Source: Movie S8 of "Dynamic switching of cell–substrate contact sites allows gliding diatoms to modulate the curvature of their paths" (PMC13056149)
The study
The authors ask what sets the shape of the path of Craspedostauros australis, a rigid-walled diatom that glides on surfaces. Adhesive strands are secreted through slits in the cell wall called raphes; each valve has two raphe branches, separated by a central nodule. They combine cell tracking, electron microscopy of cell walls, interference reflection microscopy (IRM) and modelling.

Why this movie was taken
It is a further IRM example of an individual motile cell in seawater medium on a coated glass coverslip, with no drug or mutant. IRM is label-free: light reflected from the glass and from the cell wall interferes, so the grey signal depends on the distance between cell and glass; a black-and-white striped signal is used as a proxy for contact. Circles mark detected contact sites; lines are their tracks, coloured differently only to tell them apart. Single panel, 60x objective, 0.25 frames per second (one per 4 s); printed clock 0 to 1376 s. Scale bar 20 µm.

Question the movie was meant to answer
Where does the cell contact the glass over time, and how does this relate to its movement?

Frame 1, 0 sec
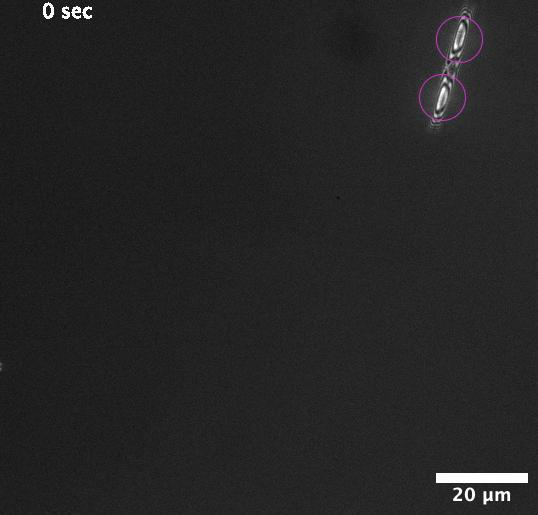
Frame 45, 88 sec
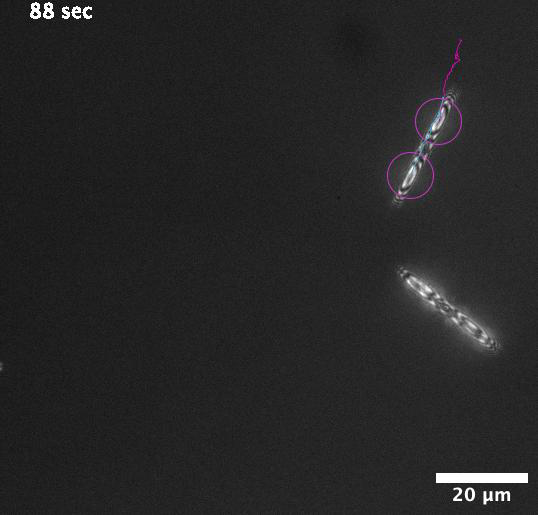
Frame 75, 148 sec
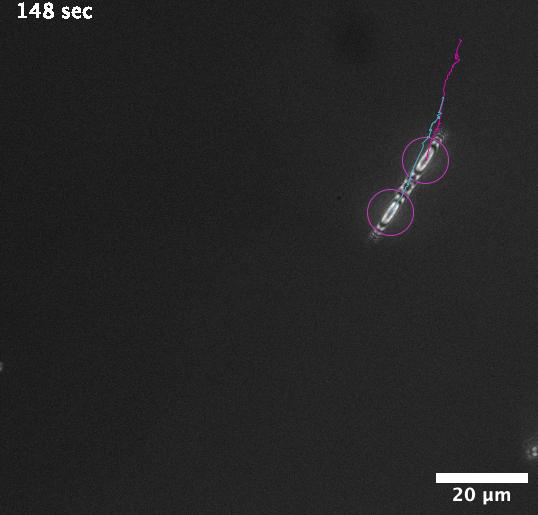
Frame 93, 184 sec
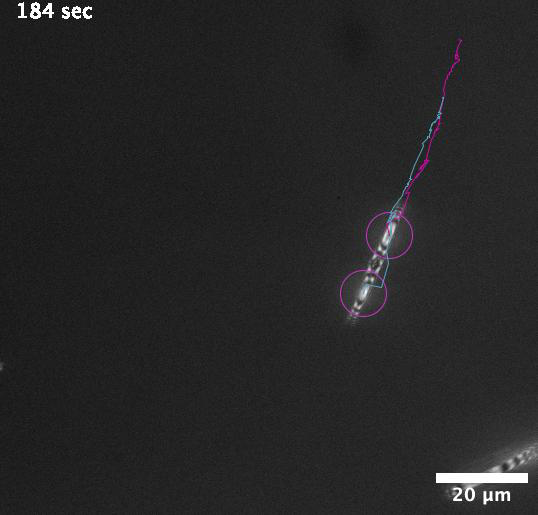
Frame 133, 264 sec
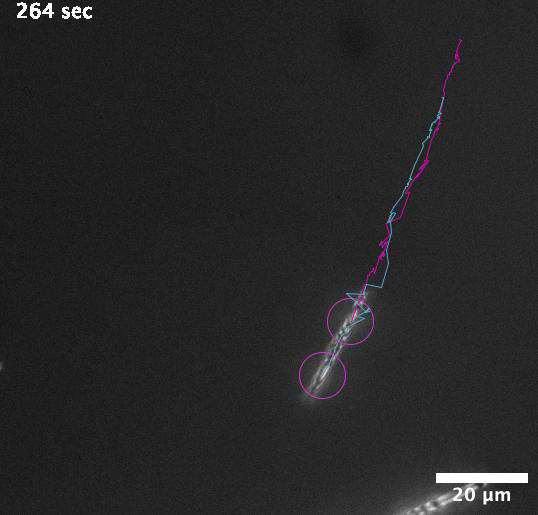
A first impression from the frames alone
The cell turns one way on two contacts and the opposite way on one. Seen: joining the two circles shows the leading end drifting clockwise during three separate two-contact periods. The axis turns about 16° to 34° from vertical at 0-148 s, about 32° to 64° from horizontal at 608-716 s (after the reversal, so with the other end leading), and about 9° to 22° at 880-1004 s. Every large one-contact turn, and the early brief lift near 176 s, goes anticlockwise. The 1228-1256 s re-landing also swings back clockwise. The notes recorded the anticlockwise pivots but not this opposite drift with both halves down. Inference: one raphe branch and two combined branches may impose opposite path curvature because of their shape. Switching contact number would then steer the cell left or right without any steering organ. Two-contact drift is small and uneven: it reverses briefly at 696-704 s and is almost absent after 1256 s.

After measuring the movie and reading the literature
One cell turns oppositely on two contacts
One filmed diatom rotates anticlockwise when balanced on one half and drifts weakly clockwise during parts of its glides on both halves, but a second cell does not follow this rule and a third does so only weakly, so a general left/right steering switch is not supported.

The tests the claim most needs are a signed comparison in many cells with known contact, and electron microscopy of the same cells' raphes. The second cannot be run here. The first could be run in three IRM cells and does not support a rule: S8 is opposite in net sign, S7 weakly so, and S6 is opposite in only 1 of 4 two-contact runs.

A Craspedostauros cell can glide with both halves of its valve near the glass, or tip up and turn on one end. The first reader saw this cell swing anticlockwise when tipped and drift clockwise when flat, and suggested that contact number steers it left or right.

The angles are real. I measured the body axis without the drawn circles and scored contact from sharpness in each half. Flat runs ended clockwise in 5 of 5 (+83 degrees), tipped runs anticlockwise in 4 of 4 (-200 degrees). A second axis estimate agrees.

The clockwise drift is fragile. Only three of the five flat runs are solid: one is brief, one is mostly a landing swing. One stretch, 620-692 s, gives about 30 degrees, while 560-620, 692-764 and 1256-1376 s are flat. Only 54% of flat frames move clockwise. Bootstrap intervals away from switches include zero for two of three block sizes. A stricter threshold gives 5 of 6 and 4 of 6. Early tipped frames, 300-340 s, turn clockwise.

The proposed cause fits poorly. With a fixed, bilaterally symmetric raphe, as the paper describes it, turning should reverse when the other end takes over. Here flat turning is clockwise with either end leading, and tipped turning anticlockwise on either end. A roll onto another valve could rescue the idea but cannot be seen.

In bright field, where contact is only inferred from curvature, S4 turns one way throughout and S5 turns net clockwise on approach and in its loops.

My reading, inferred and untested: tipping gives a strong turn; flat gliding is nearly straight, with small residual turning from partial contact, re-alignment or shifts of the active zone. Simple re-alignment on landing is not enough, since two of four landings carry strongly anticlockwise changes.

The nearest paper is the source. It reports the curvature difference in absolute values and attributes rare sigmoid paths to opposing raphe curvature. What is left as new is the signed comparison, in three cells, with no consistent result. Searches found nothing closer.

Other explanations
(1) Raphe geometry: terminal and central raphe zones of this cell have opposite effective curvature. About 13%. For: SEM of other cells shows both curvature signs along a branch; S7 is weakly opposite. Against: two-contact turning is clockwise with end A leading (+31 deg over 120 um) and with end B leading (+20 deg over 95 um); one-contact turning is anticlockwise on A or B. A fixed, bilaterally symmetric raphe should reverse the sense when the ends swap roles. S6 does not fit in 3 of 4 runs. The decisive test, SEM of the same cell, cannot be run here.
(2) Restoring re-alignment after lifts as the whole explanation. About 17%. For: sawtooth at 160-300 s and swing at 1228-1256 s. Against: 620-692 s comes about 90 s after landing, and two of four 1-to-2 switches carry strongly anticlockwise changes (-35, -40).
(3) Roll onto another valve between episodes: about 5%, not visible in IRM, untestable here.
(4) Artefact in the angles: under 5%; two axis estimates agree, although they share the same images. Contact scoring at 160-236 s is ambiguous.

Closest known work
Nearest: PMC13056149 (source, opened): same movie, same contact switch, larger curvature on one contact, opposing raphe curvature offered for sigmoid paths. Differs: no signed comparison of contact states in what I read.
PMC11962607 (passages opened): five other diatom species; pivots about the trailing end when partly adhered, both senses occur; glide curvature follows raphe curvature. No glide-versus-pivot sign coupling in those passages.
PMC11420354 (passages opened): C. australis myosins; circular, spiral and sigmoidal paths mentioned, no link to contact number in those passages.
Left as new: only the signed comparison in three IRM cells, which gives no consistent rule. Three searches returned nothing closer; older diatom-movement papers were not reachable.

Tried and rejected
First tracker merged with, and first corridor tracker jumped to, a passing cell at about 730-800 s; corrected by reinitialising at 772 s and 780 s and blanking the neighbour. Frames about 730-770 s remain less reliable. Turn-per-travel correlation: none. First centroid-line check failed on missing values, repeated with medians that skip them. First S5 track failed; the second worked until loops overlapped. S1 opened, but about 10 s per frame, dense overlays and no contact information, so no population test.

